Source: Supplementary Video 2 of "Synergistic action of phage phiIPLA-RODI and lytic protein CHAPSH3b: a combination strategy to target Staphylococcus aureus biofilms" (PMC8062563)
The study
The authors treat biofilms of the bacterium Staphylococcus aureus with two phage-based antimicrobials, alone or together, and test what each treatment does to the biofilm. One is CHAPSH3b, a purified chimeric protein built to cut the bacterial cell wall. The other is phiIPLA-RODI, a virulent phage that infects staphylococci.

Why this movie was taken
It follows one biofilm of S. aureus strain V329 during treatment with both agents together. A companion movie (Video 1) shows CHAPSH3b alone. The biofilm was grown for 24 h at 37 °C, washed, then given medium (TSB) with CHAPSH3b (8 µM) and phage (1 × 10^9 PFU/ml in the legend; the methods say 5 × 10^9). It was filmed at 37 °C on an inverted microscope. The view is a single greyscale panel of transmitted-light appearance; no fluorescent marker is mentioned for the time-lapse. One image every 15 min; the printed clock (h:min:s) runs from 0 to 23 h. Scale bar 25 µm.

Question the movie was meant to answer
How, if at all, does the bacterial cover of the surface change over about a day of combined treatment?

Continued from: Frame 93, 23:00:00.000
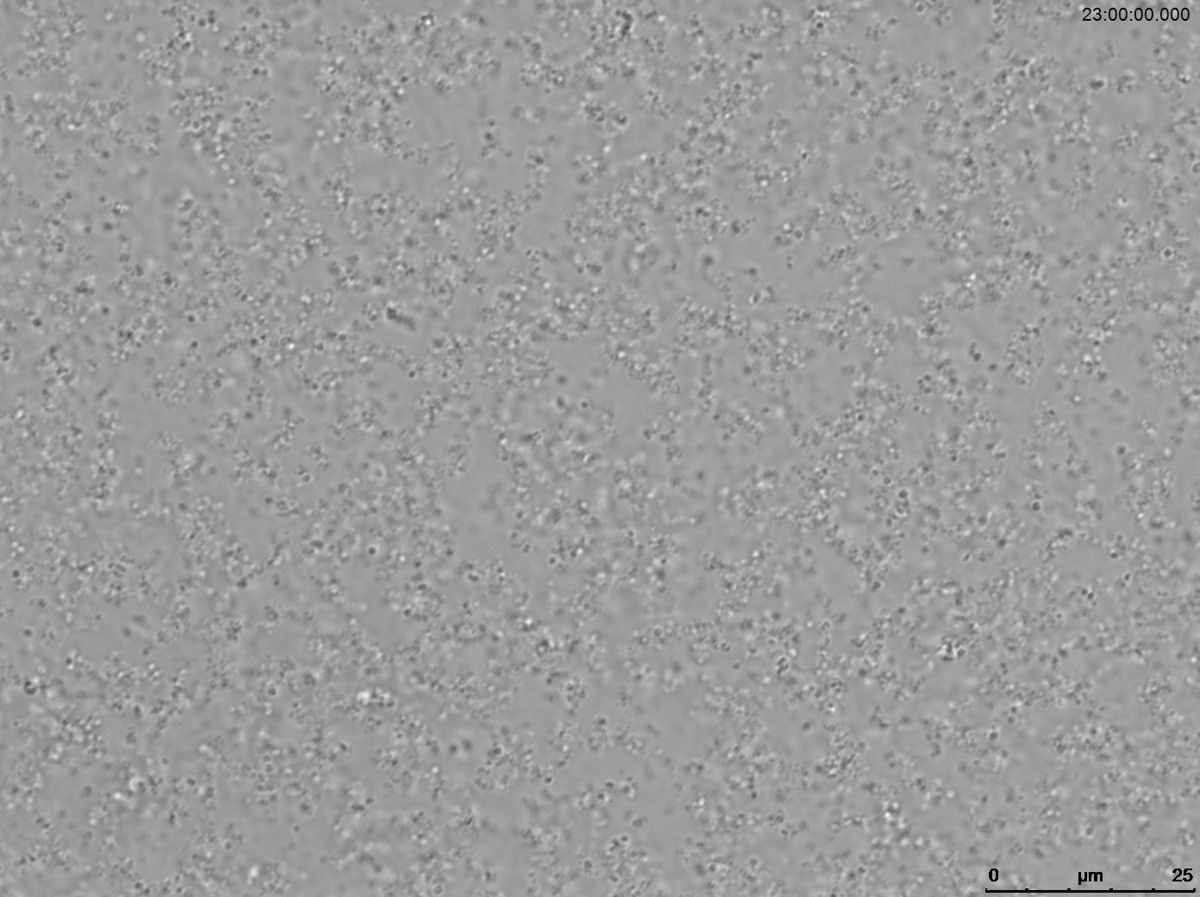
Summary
A *S. aureus* biofilm holds together through matrix and surface adhesins, and each coccus depends on its wall to withstand turgor. CHAPSH3b is built to cut that wall from outside; the phage must infect, replicate and lyse its host from within. The day-old biofilm began as a nearly continuous carpet. Cell-poor area stayed near 4 per cent of the surface until about 1 h 15, rose slowly to 8 per cent by 2 h, then climbed to about 22 per cent by 2 h 45, 42 per cent by 3 h 30 and 60 per cent by 4 h 30. Loss continued until about 7 h 15, and after about 5 h 15 the last round cells gave way to pale, irregular specks, probably wall ghosts and debris. Between 7 h 30 and about 9 to 10 h, specks and ragged clusters came back to nearly half the surface. They were smaller than cocci and became fixed only gradually, so I read this mostly as settling. From 10 h 30 to 23 h cover rose only from about 45 to 53 per cent.

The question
Bacterial cover fell from a nearly continuous layer to scattered small groups by 4 h 30 and faint remnants by 7 h 30. Material partly returned by about 9 h, but the dense carpet was not rebuilt by 23 h. The frames at 0, 2 and 4 h 30 show the loss; 16 h 30 and 23 h show ragged, largely stable clusters. The companion movie of CHAPSH3b alone makes a strong contrast: its carpet dissolves on a similar or slightly faster course, is sparsest at about 5 h 15, then refills with bodies of coccus size and is densely covered again by about 12 h. The combined treatment therefore prevented the visible recovery seen with enzyme alone, in the one biofilm filmed for each. With no untreated, phage-only or viability record here, the pair does not show how the agents cooperate, and transmitted light cannot separate living cocci from ghosts late on.

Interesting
First, visible loss lagged by an hour or more and then proceeded gradually, although CHAPSH3b kills suspended cells within minutes (PMC6989612). The enzyme-alone movie also keeps a nearly full carpet for about two hours, so phage replication is not needed to explain the lag; slow penetration or killed cells keeping their shape are likelier. I am confident of the lag, less so of its cause. Enzyme, phage and inactivated enzyme, each filmed with a membrane-permeability dye, could separate these.

Second, the phage made no visible difference to how fast cover was lost, but the movies diverge after about 5 h, when survivors of the enzyme refill the surface and those under both agents do not. Probably phage removes cells that outlast or escape the enzyme as they resume growth. One biofilm each makes this moderate evidence. Repeats, a phage-only movie and labelled phage would test it.

Third, material returned after 7 h 30 as specks of which half look narrower than 0.75 µm, against a quarter of the earlier cocci, and images then matched better hour by hour. Released DNA and wall fragments may glue ghosts to the surface, possibly sheltering survivors. The return and its small particle size are fairly clear, its composition uncertain. DNase, viability staining, focal stacks and plating after removing both agents would help.

